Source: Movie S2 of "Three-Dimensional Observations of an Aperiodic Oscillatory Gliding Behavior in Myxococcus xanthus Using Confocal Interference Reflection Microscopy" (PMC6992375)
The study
The authors use confocal interference reflection microscopy (IRM), a label-free method, to study how the rod-shaped bacterium Myxococcus xanthus sits and moves on glass, comparing wild type with motility mutants.

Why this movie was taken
It shows the DK1622 ΔaglQ mutant, which lacks a part of the AglRQS complex that supplies proton motive force for gliding; the wild type is filmed separately. Live cells are in liquid DCYE medium in a glass-bottom dish, after 20 min to adhere. It is a single-panel, background-corrected field (60x/1.35 oil objective). Reflected 488 nm light is cyan, 635 nm magenta; nothing is fluorescent. Light reflected from the glass and from the cell's lower surface interferes: in theory, contact is dark, and the first bright fringes lie about 92 nm (cyan) and 119 nm (magenta) above the glass. Colour order along a cell indicates slope. 200 frames; the printed clock runs 00:00 to 10:46 (apparently min:s), about 3.2 s per frame. Scale bar 20 µm.

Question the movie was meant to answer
Without AglQ, how do the cells move, and what do the fringes along each cell do over time?

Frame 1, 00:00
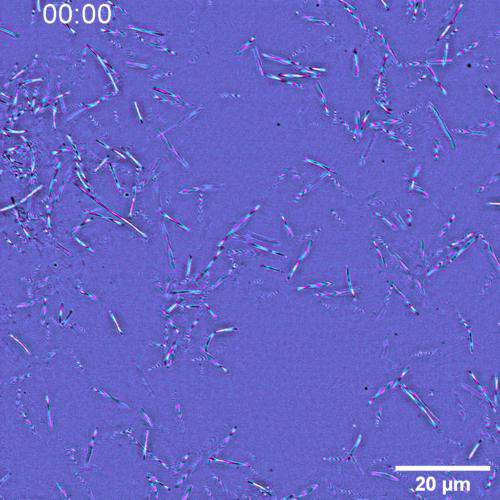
These are *Myxococcus xanthus* rods, several micrometres long, that have settled on glass under liquid medium. The species normally moves in two ways. In gliding, envelope-spanning Agl–Glt complexes use proton motive force, supplied through the AglRQS channel, to push against the substrate at focal adhesions along the cell. In twitching, type IV pili extend from the leading pole, attach and retract, pulling the cell along. Deleting *aglQ* should disable the gliding motor while leaving the pili intact, so the experiment asks what movement remains and whether a cell without working adhesion motors still holds its underside close to the glass.

The rods are currently attached in very different postures, some isolated and others crossing in a crowded group at the left. Several carry one long, nearly continuous fringe, so they lie almost parallel to the glass, though at bright-fringe height rather than in dark contact along their length. Many others are crossed by repeated fringes at both wavelengths, meaning that their lower surface changes height along the cell; the most closely banded are tilted steeply, probably held near one pole or resting on neighbours. One frame cannot show which cells move, or whether a raised part is steady or swinging.

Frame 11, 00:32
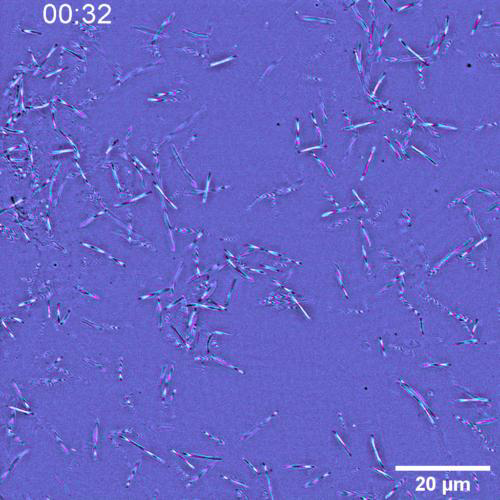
Without AglQ, many cells are still highly mobile, and many keep changing how closely they lie against the glass. Within 32 s much of the population rearranges: flat isolated rods leave their places, cells turn up on bare glass, and the group at the left remodels while keeping a file of rods end to end. A flat rod near the lower edge slides about 6 µm roughly along its axis in 29 s, or 12 µm/min, turning slightly and fading briefly at 00:06 before its bright fringe returns. Mean *M. xanthus* gliding speed is about 4 µm/min [PMC4014417], so this fits pilus retraction better, although the pili are not visible and Brownian motion of loosely held cells may contribute. A pair at lower right stays put, which argues against bulk flow or stage drift.

Fringes change on the same timescale. Right of the left-hand group, what appears to be one rod goes from faint, long fringes to a single bright one at 00:16, then splits into unequal stretches and dims as its body turns by about 15°. It was never steeply tilted, so it mainly changes height, tilting only slightly. Probably its adhesion is confined to a small region, leaving the rest free to swing.

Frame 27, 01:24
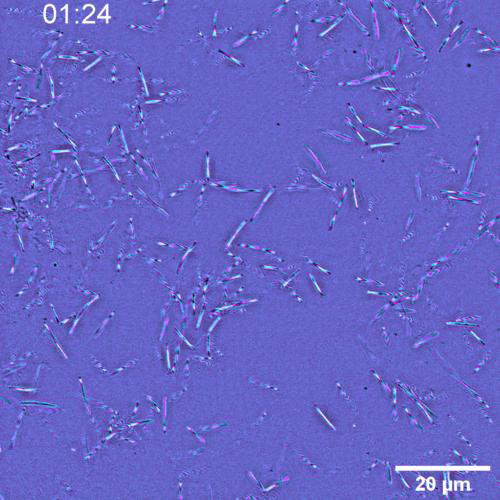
Cells without AglQ keep moving, and they now do so largely in contact with one another, repeatedly making and breaking files and clumps. Across the middle of the field, rods link up within about 40 s into an end-to-end chain that joins a long-standing crossed pair to the crowd below. Meanwhile the curved stream at upper right breaks up into separate rods. Toward the right edge, several rods settle side by side and stay together for at least 15 s. This fits pilus-driven social motility, in which pili are known to grip polysaccharide on neighbours. Sticky cells colliding by Brownian motion could also join like this.

Attachment is patchy and reversible. A rod beside the left-hand file holds its place and its continuous fringe, and the lower-right pair also persists. Elsewhere, what is probably a single rod creeps about 5 µm in 36 s while its bands lengthen into broader fringes, then vanishes within 6 s. Lying flatter therefore did not secure it to the glass.

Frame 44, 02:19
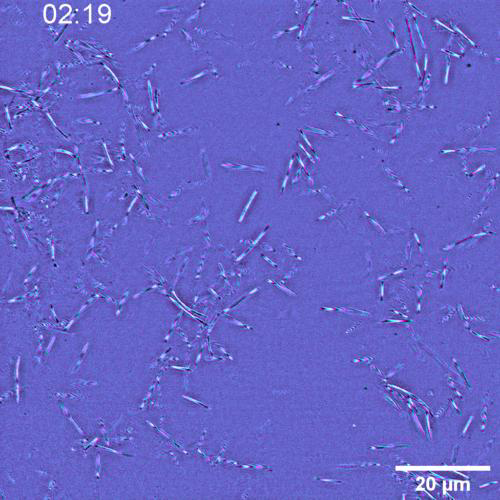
Cells lacking AglQ still turn over rapidly as individuals, but the contacts between them differ in durability. The end-to-end chain across the middle breaks within about 10 s, and the crossed pair beside it later fades from the near-glass zone. By contrast, rods in the central crowd align into a curved bundle, building up from about 01:43, and the lower-right raft persists throughout. Side-by-side contact, probably through surface polysaccharide and pili, gives more adhesive area than pole-to-pole contact; simple packing of rods could also favour it.

In the left-hand file, one rod keeps its upper end beside the long-persistent flat cell while its bands merge into a long fringe, separate again, and its free end swings. This supports attachment near one pole.

What looks like one isolated flat rod, below the central crowd, shifts about 5 µm roughly along its axis in 36 s, then dims and is lost. Pilus pulling could do this, but so could drift of a weakly held cell.

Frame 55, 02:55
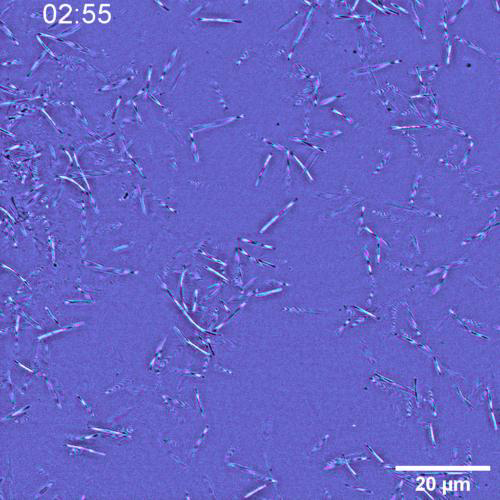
Without AglQ, some cells travel nearly along their own axes while lying flat. A rod at the upper edge of the central crowd moves about 8 µm away from it in 36 s, keeping a continuous fringe, while a neighbour ahead of it vanishes between 02:35 and 02:42. To the left of the crowd, two rods that had been touching both shift about 4 µm the same way; one stays level, and the other pivots as its bands merge into a long fringe by 02:48. Between them and the left-hand group, another rod holds its place, so the whole field is not drifting. Pilus retraction probably drives these runs, though local drift could carry both members of the pair.

Side-by-side adhesion looks less durable than end-to-end alignment here. In the curved bundle, an inner rod swings away between 02:25 and 02:45, while the outer rods remain as one continuous curved file. The lower-right raft shrinks to a few rods. Neither contact with neighbours nor lying flat seems to hold most of these cells for long.

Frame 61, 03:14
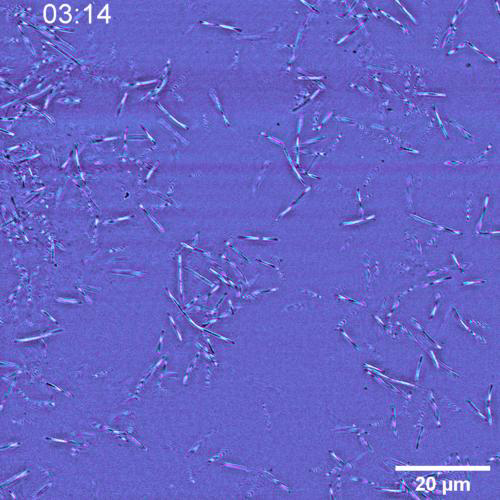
Without AglQ, cells still make sustained runs close to the glass. The rod leaving the upper edge of the central crowd keeps advancing, about 4–5 µm roughly along its axis in 19 s, and brings its leading end next to a rod in the cluster above. The flat rod left of the crowd travels about 4 µm the opposite way, breaking briefly into faint bands at 03:01 before its long fringe returns, while a small rod just above it stays almost in place. The curved file edging the crowd also moves: its outer end creeps about 4 µm along the file's own line. Opposed, axial motion past a stationary cell is hard to explain by drift; pilus retraction is the likelier cause.

Cells also arrive from above and settle. Near the left-hand file, a faint, banded rod appears over bare glass around 03:05, levels into a bright fringe by 03:11, then pivots slightly. Meanwhile a curved flat rod in that file loses its continuous fringe between 02:58 and 03:01.

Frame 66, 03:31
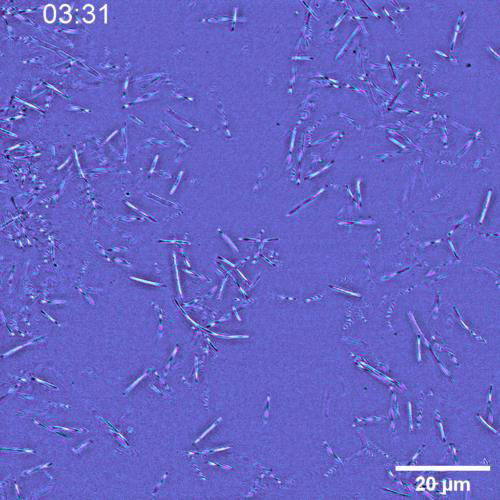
Without AglQ, cells keep making axial runs in different directions, and one run now seems to carry several joined rods together. The curved file along the central crowd keeps sliding, another 3–4 µm along its own length and faster after about 03:21, its rear end following the curve while the leading end swings outward. Pilus retraction by one or more members, passed through sticky contacts, could pull the file this way.

The rod that left the top of the crowd continues about 3 µm, slipping partly sideways, while the flat rod left of the crowd goes a similar distance the opposite way. The small rod above it holds its place, as does a flat cell in the left-hand file that has lain there since about 02:45, further weakening whole-field drift.

Adhesion still turns over within seconds. A flat rod touching the lower left-hand file loses its fringe between 03:27 and 03:31, while a faint rod beside the central crowd levels into one continuous fringe, probably settling.

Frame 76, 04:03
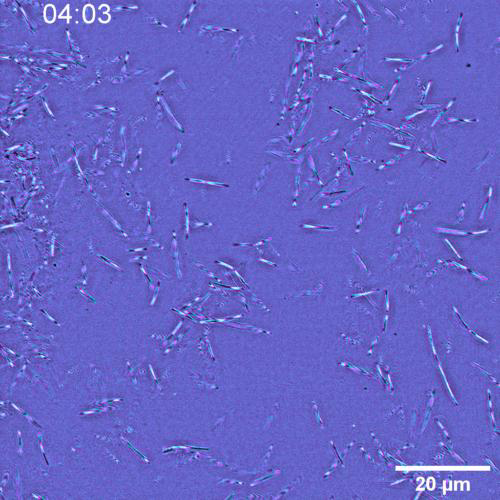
Without AglQ, files of cells come apart and re-form within seconds, while single rods still make long axial runs. The curved file along the central crowd breaks up between 03:37 and 03:40, so whatever joined its rods was short-lived; they may have been moving in parallel rather than towing one another. A long flat rod near the file's former rear then moves about 4 µm out of the crowd along its axis, mostly between 03:40 and 03:53. Farther right, what is probably one flat rod covers roughly 7 µm along its axis, faster after 03:47. Pilus retraction fits these uneven runs better than steady drift.

New files form elsewhere. The left-hand file lengthens from about 15 to 22 µm, while its flat cell keeps its upper end in place as its fringe shortens, so probably only that region stays anchored. At lower right, rods line up end to end by 03:53, then slide together along the file's length. Above the crowd, a faint banded rod at 03:53 shows a long bright fringe by 03:57 and remains, apparently settling within seconds.

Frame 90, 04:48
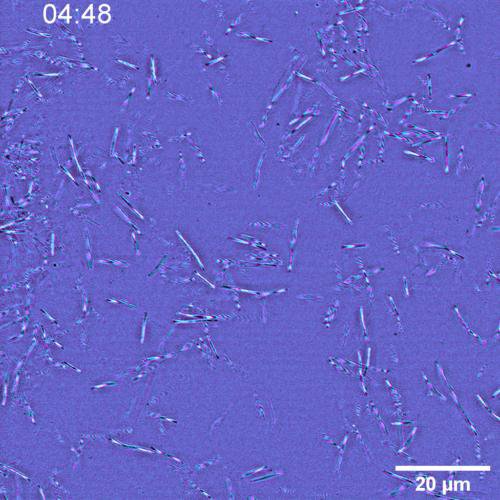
Without AglQ, cells make their longest and most continuous runs so far, keeping at least part of the underside near the glass. A rod below the upper-right cluster travels about 13 µm along its axis in 45 s, mostly after 04:16, and its fringes change between close bands and longer stretches, so it rocks while advancing. A flat file about 11 µm long near the right edge, either two rods end to end or one long cell, slides about 10 µm toward the field edge by 04:42 with its fringe nearly unbroken. A flat rod to its left moves about 5 µm the opposite way by 04:19. Speeds of 15–20 µm/min in three directions suit pilus retraction better than gliding or a common flow, though local currents are not excluded.

Between these rods, cells of the cluster converge into a star by about 04:26, then rearrange. The flat cell in the left-hand file regains its longer fringe, having moved only about 2 µm, so the shortening was a reversible tilt rather than release.

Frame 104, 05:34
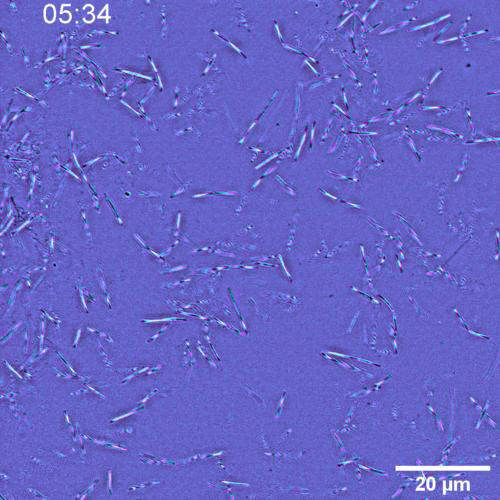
Cells without AglQ continue to make directed runs while others hold their places. From about 05:11 a long straight rod, or two joined end to end, pulls away from the left side of the upper-right cluster and slides roughly 5 µm along its axis by 05:34, a fairly steady 13–15 µm/min. A longer-fringed neighbour stays nearly still from 05:18, so local drift is unlikely; pilus retraction fits better. The flat cell in the left-hand file also remains in place.

The central crowd reorganises: rods stacked side by side until about 05:05 spread into an end-to-end file roughly 24 µm long by 05:34. Packing side by side is therefore no lasting bond here.

Lying flat remains a poor sign of firm attachment. A bright flat rod, absent at 05:18, lies over bare glass above this file from 05:21 to 05:27 and is gone by 05:31. By contrast, a flat pair at lower right persists from about 05:05, so adhesion lasts very different times.

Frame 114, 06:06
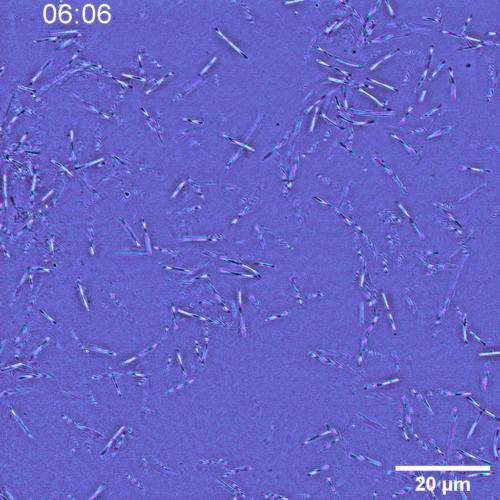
Without AglQ, cells still pivot on one end while neighbours move past. An end-to-end pair, or one long cell, below the upper-right cluster keeps its upper end fixed from 05:34 to 06:00 while the rest swings about 20° and a continuous stretch breaks into bands, so probably only that pole is anchored. Beside it, a rod shifts roughly 8 µm by 05:57, mostly after 05:44, turning as it goes. Because it moves partly sideways, loose drift is as plausible as pilus retraction. The isolated flat rod near the top of the field hardly moves throughout.

The upper-right cluster loses its diagonal file of rods, which breaks apart by about 05:50, but its core fills with flat rods in many directions by 06:06. On its left flank, several rods converge into a V by 06:00, then trail as a narrower bundle, probably through pili or sticky surface polysaccharide.

The flat lower-right pair tilts into close bands after 05:50, and the 24 µm central file has dispersed, so even longer-lasting holds prove temporary.

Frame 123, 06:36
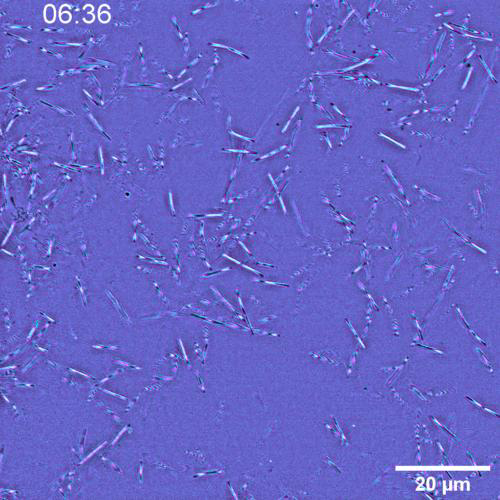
Without AglQ, cells can stay anchored at one end while the rest of the rod turns. The isolated rod near the top, almost still before, swings about 30° around its lower end. On the way its fringe shortens and bands at 06:16–06:23, then becomes continuous again by 06:26, so it lifts as it turns and settles in the new direction. In the crossed pair below it, the flatter member turns by about 15°, mostly by 06:26, with its far end nearly in place. Probably one pole adheres while pili, neighbours or Brownian motion turn the body; the pili cannot be seen.

Contacts between cells remain brief. The bundle trailing from the upper-right cluster opens into strands, and one forms a curved end-to-end link to the crossed pair by 06:23, but only separated rods remain there by 06:36. The long file farther right breaks between 06:10 and 06:16. Meanwhile, a rod absent at 06:23 lies flat beside the cluster from 06:26, having shifted only 1–2 µm by 06:36, which suggests rapid settling. At left, what is probably the rod that long lay flat keeps only its upper end in place and is now banded and more upright.

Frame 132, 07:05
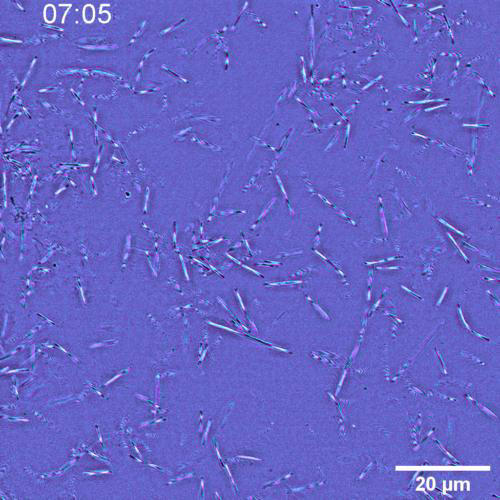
Without AglQ, cells still link into long files near the glass, and one whole file turns without breaking. Below the central crowd, rods joined end to end, apparently the same ones throughout, shift 3–4 µm and rotate about 8° as their bands merge into a nearly continuous fringe. At lower right, scattered tilted rods align into a file roughly 24 µm long by 07:05. A rod in the central crowd and a banded rod at left barely move, so whole-field drift cannot explain this; pili and sticky polysaccharide probably contribute.

Below the upper-right cluster, a rod slides about 5 µm roughly along its axis by 06:55, fast enough for pilus retraction, then its fringe is lost. The cluster's own file disperses over the same period, leaving mostly banded rods.

The isolated rod near the top swings much farther, apparently becoming nearly vertical in the image plane and banded by 07:02. Its lower end also shifts, so the anchoring I proposed there was temporary at best.

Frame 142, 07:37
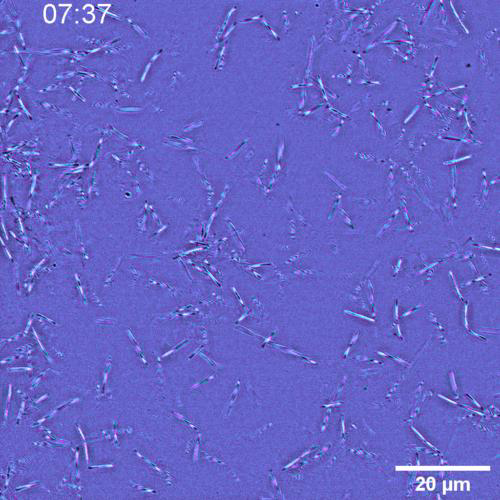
Without AglQ, cells make rapid runs in different directions, both singly and as joined files. Below the upper-right cluster, what appears to be one rod travels about 10 µm toward the cluster from 07:11 to 07:37, roughly 24 µm/min. Its banding changes throughout, so it probably rocks rather than sliding on a fixed contact. Because it also slips partly sideways, drift may add to pilus retraction.

The file below the central crowd slides about 6 µm the opposite way along its own axis, at a fairly steady pace. This strengthens the idea that joined rods can be pulled together, although its trailing part has dimmed by 07:37, probably tilting or lifting away. A curved pair near the right edge and a banded rod at left stay put, so the whole field is not flowing.

Contacts remain temporary: the 24 µm lower-right file loses its continuous fringes by 07:11, and an end-to-end file below the upper-right cluster breaks by 07:21. In the cluster, a linked pair lasts until 07:31 before rearranging.

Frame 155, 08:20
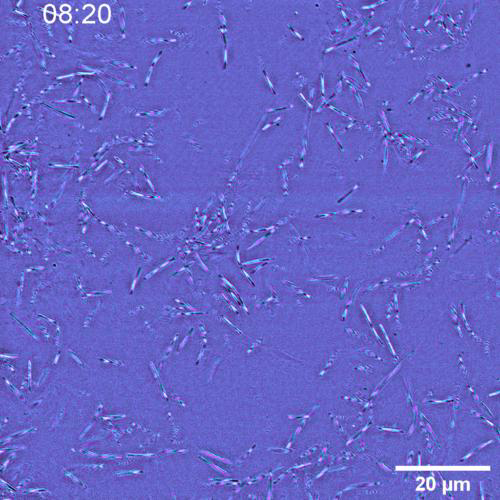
Without AglQ, some rods still run along their axes while others stay fixed. What appears to be one flat rod below the top edge of the field travels about 6 µm nearly axially from 08:00 to 08:20, roughly 20 µm/min. A flat rod at the lower left of the central crowd slides some 7 µm outward, fastest around 07:50–08:00. An isolated rod at upper left hardly moves, so pilus retraction fits better than whole-field flow.

Beside the departing rod, another separates and turns steeper, probably held near one end. Within the crowd, many rods become closely banded after 08:00, apparently tilting over neighbours, while just below it a side-by-side pack keeps long fringes for at least 20 s. To the left, a faint banded rod levels and stays flat from 08:13, probably settling.

The sliding file below the crowd loses its fringes by about 07:44, so joint motion there was short-lived. Meanwhile, a new chain of tilted rods reaches toward the crowd from the left by 08:20.

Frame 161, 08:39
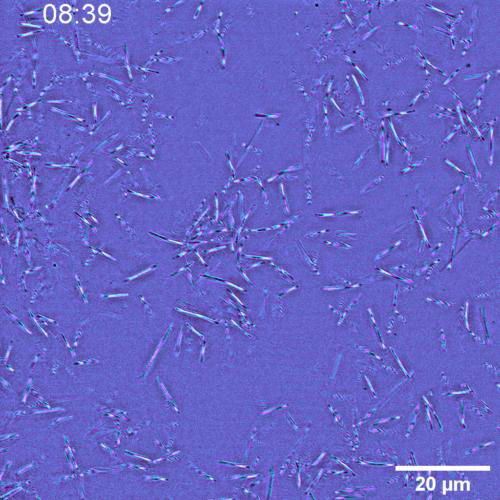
Cells lacking AglQ pass different motions through the same contacts: in a touching pair, one rod can leave while its partner stays. At left, a flat rod holds its place while the rod forming a V with it tilts and is lost by about 08:29. Right of centre, in what appears to be the same overlapping pair throughout, the leading rod advances about 5 µm roughly axially while its partner shifts only 1–2 µm, so their contact did not lock them together.

The rod leaving the central crowd keeps sliding outward, about 4 µm in 19 s (roughly 12 µm/min), with its fringe still long. Opposed runs past stationary cells again favour pilus retraction, though pili are not visible.

The crowd loosens below and builds above. Its side-by-side pack opens after 08:26, one flat rod curving away from companions that become banded, while rods join into a branched file at the upper edge. The chain reaching in from the left disperses by about 08:29, when a flat rod appears at that edge and remains.

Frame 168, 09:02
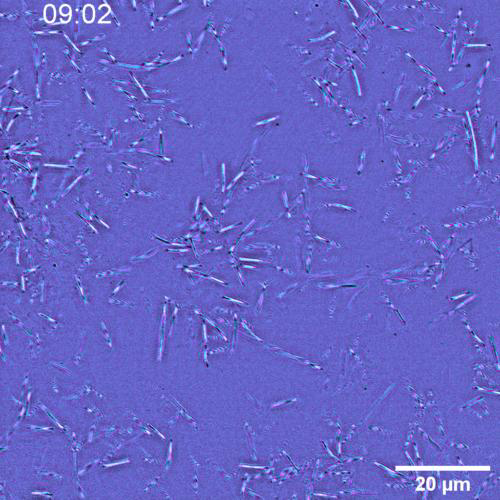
Without AglQ, the same cell can run, stall and tilt within seconds, as expected if each pull depends on a short-lived hold. The rod that was leaving the central crowd has stopped; its outer end slips back about 1 µm by 09:02. A long flat rod low in the crowd slides about 3 µm nearly axially (roughly 8 µm/min), keeping its continuous fringe until it breaks into bands at about 08:59. A rod above the crowd, visible from 08:52, advances about 2 µm toward it while levelling. Pilus retraction probably contributes, but these shorter moves discriminate less well against drift.

Up and left of the crowd, a flat rod holds its place until 08:52, then becomes banded without moving far, so it tilts up before any release. Nearby, a rod in a V keeps its lower end beside its partner while swinging about 20°, mostly after 08:59, again suggesting anchorage at one pole.

A file below and to the right of the crowd keeps its outer end fixed from 08:42 onward, while the side-by-side pack has thinned further.

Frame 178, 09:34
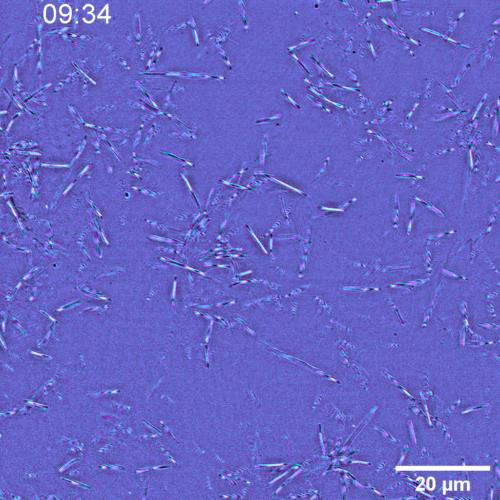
Without AglQ, files of joined rods still slide along their own length and keep their underside near the glass. At upper left, a curved, partly banded chain is replaced by 09:18 by a straighter flat file, probably including the same cells. Its leading end then advances about 4 µm by 09:34, a steady 15 µm/min. Below the central crowd, the file whose outer end had been fixed creeps about 4 µm outward after 09:08, while a rod near its inner end keeps its lower end in place. Flat rods at far left also hold, so retraction by one or more members fits better than whole-field drift, though the pili are unseen.

Attachment and movement again coexist: at the crowd's upper edge, what is probably one banded rod levels into a long fringe by 09:28 while advancing about 3 µm. The isolated flat rod above it briefly bands at 09:18, then recovers in place, so it tilts without letting go.

At lower right, rods gather into a star by about 09:24, probably through pole contacts, and it persists.

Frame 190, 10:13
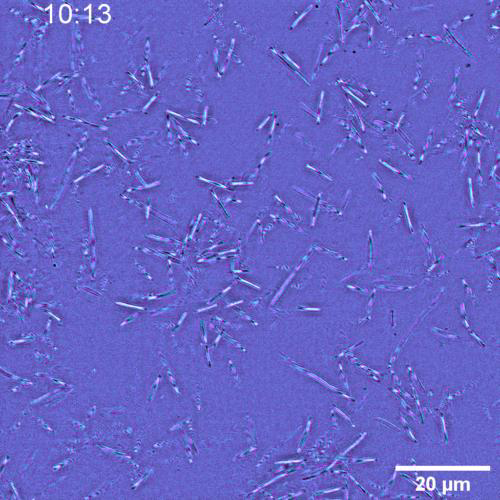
Cells lacking AglQ still link into chains that reach across open glass and meet rods at a distance. From a junction at the central crowd's upper edge, a side strand lengthens and curves upward after 09:54. By 10:07 it is roughly 17 µm long and ends beside the isolated flat rod above; by 10:13 it has broken and a V stands where that rod lay. The strand may have tugged it through pili or sticky polysaccharide, although a simple collision would look similar.

What appears to be one rod right of the crowd travels about 11 µm toward the same junction, fastest before 09:54. Meanwhile, the file below the crowd creeps another 4 µm the opposite way, largely flat, and rods at far left hold. Opposed motion again favours pilus retraction over whole-field drift.

The lower-right star opens into a more aligned bundle by 10:13, and the straight upper-left file is gone, so pole contacts and files are both temporary. The bundle lies in a strip along the lower edge where cells now cover much more glass than they did before 08:00, so cells gather there even as their contacts change.

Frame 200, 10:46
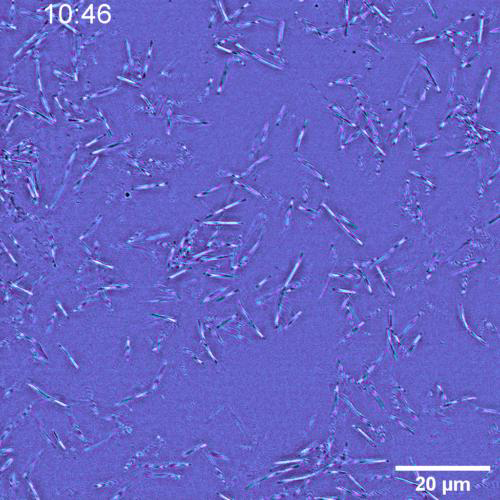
Without AglQ, cells are still making fast axial runs as the recording ends, so losing this gliding motor component leaves movement near the glass possible. Above the central crowd, a flat rod slides about 5 µm almost along its axis between 10:20 and 10:36 (roughly 19 µm/min), then slows. The rod ahead of it moves about 6 µm the same way by 10:46. Both join a branching file that forms by 10:36 and keeps its junction to the end. A flat rod farther left hardly moves, so pilus retraction is likelier than broad flow, although local drift could carry neighbours together.

Right of the crowd, an end-to-end file about 15 µm long holds its place while its faint fringe brightens by 10:36, probably as its height above the glass changes, then kinks at mid-length by 10:46. The curved pair near the right edge levels without leaving, while the file that crept outward below the crowd has been lost. Attachment therefore remains patchy, reversible and compatible with movement.

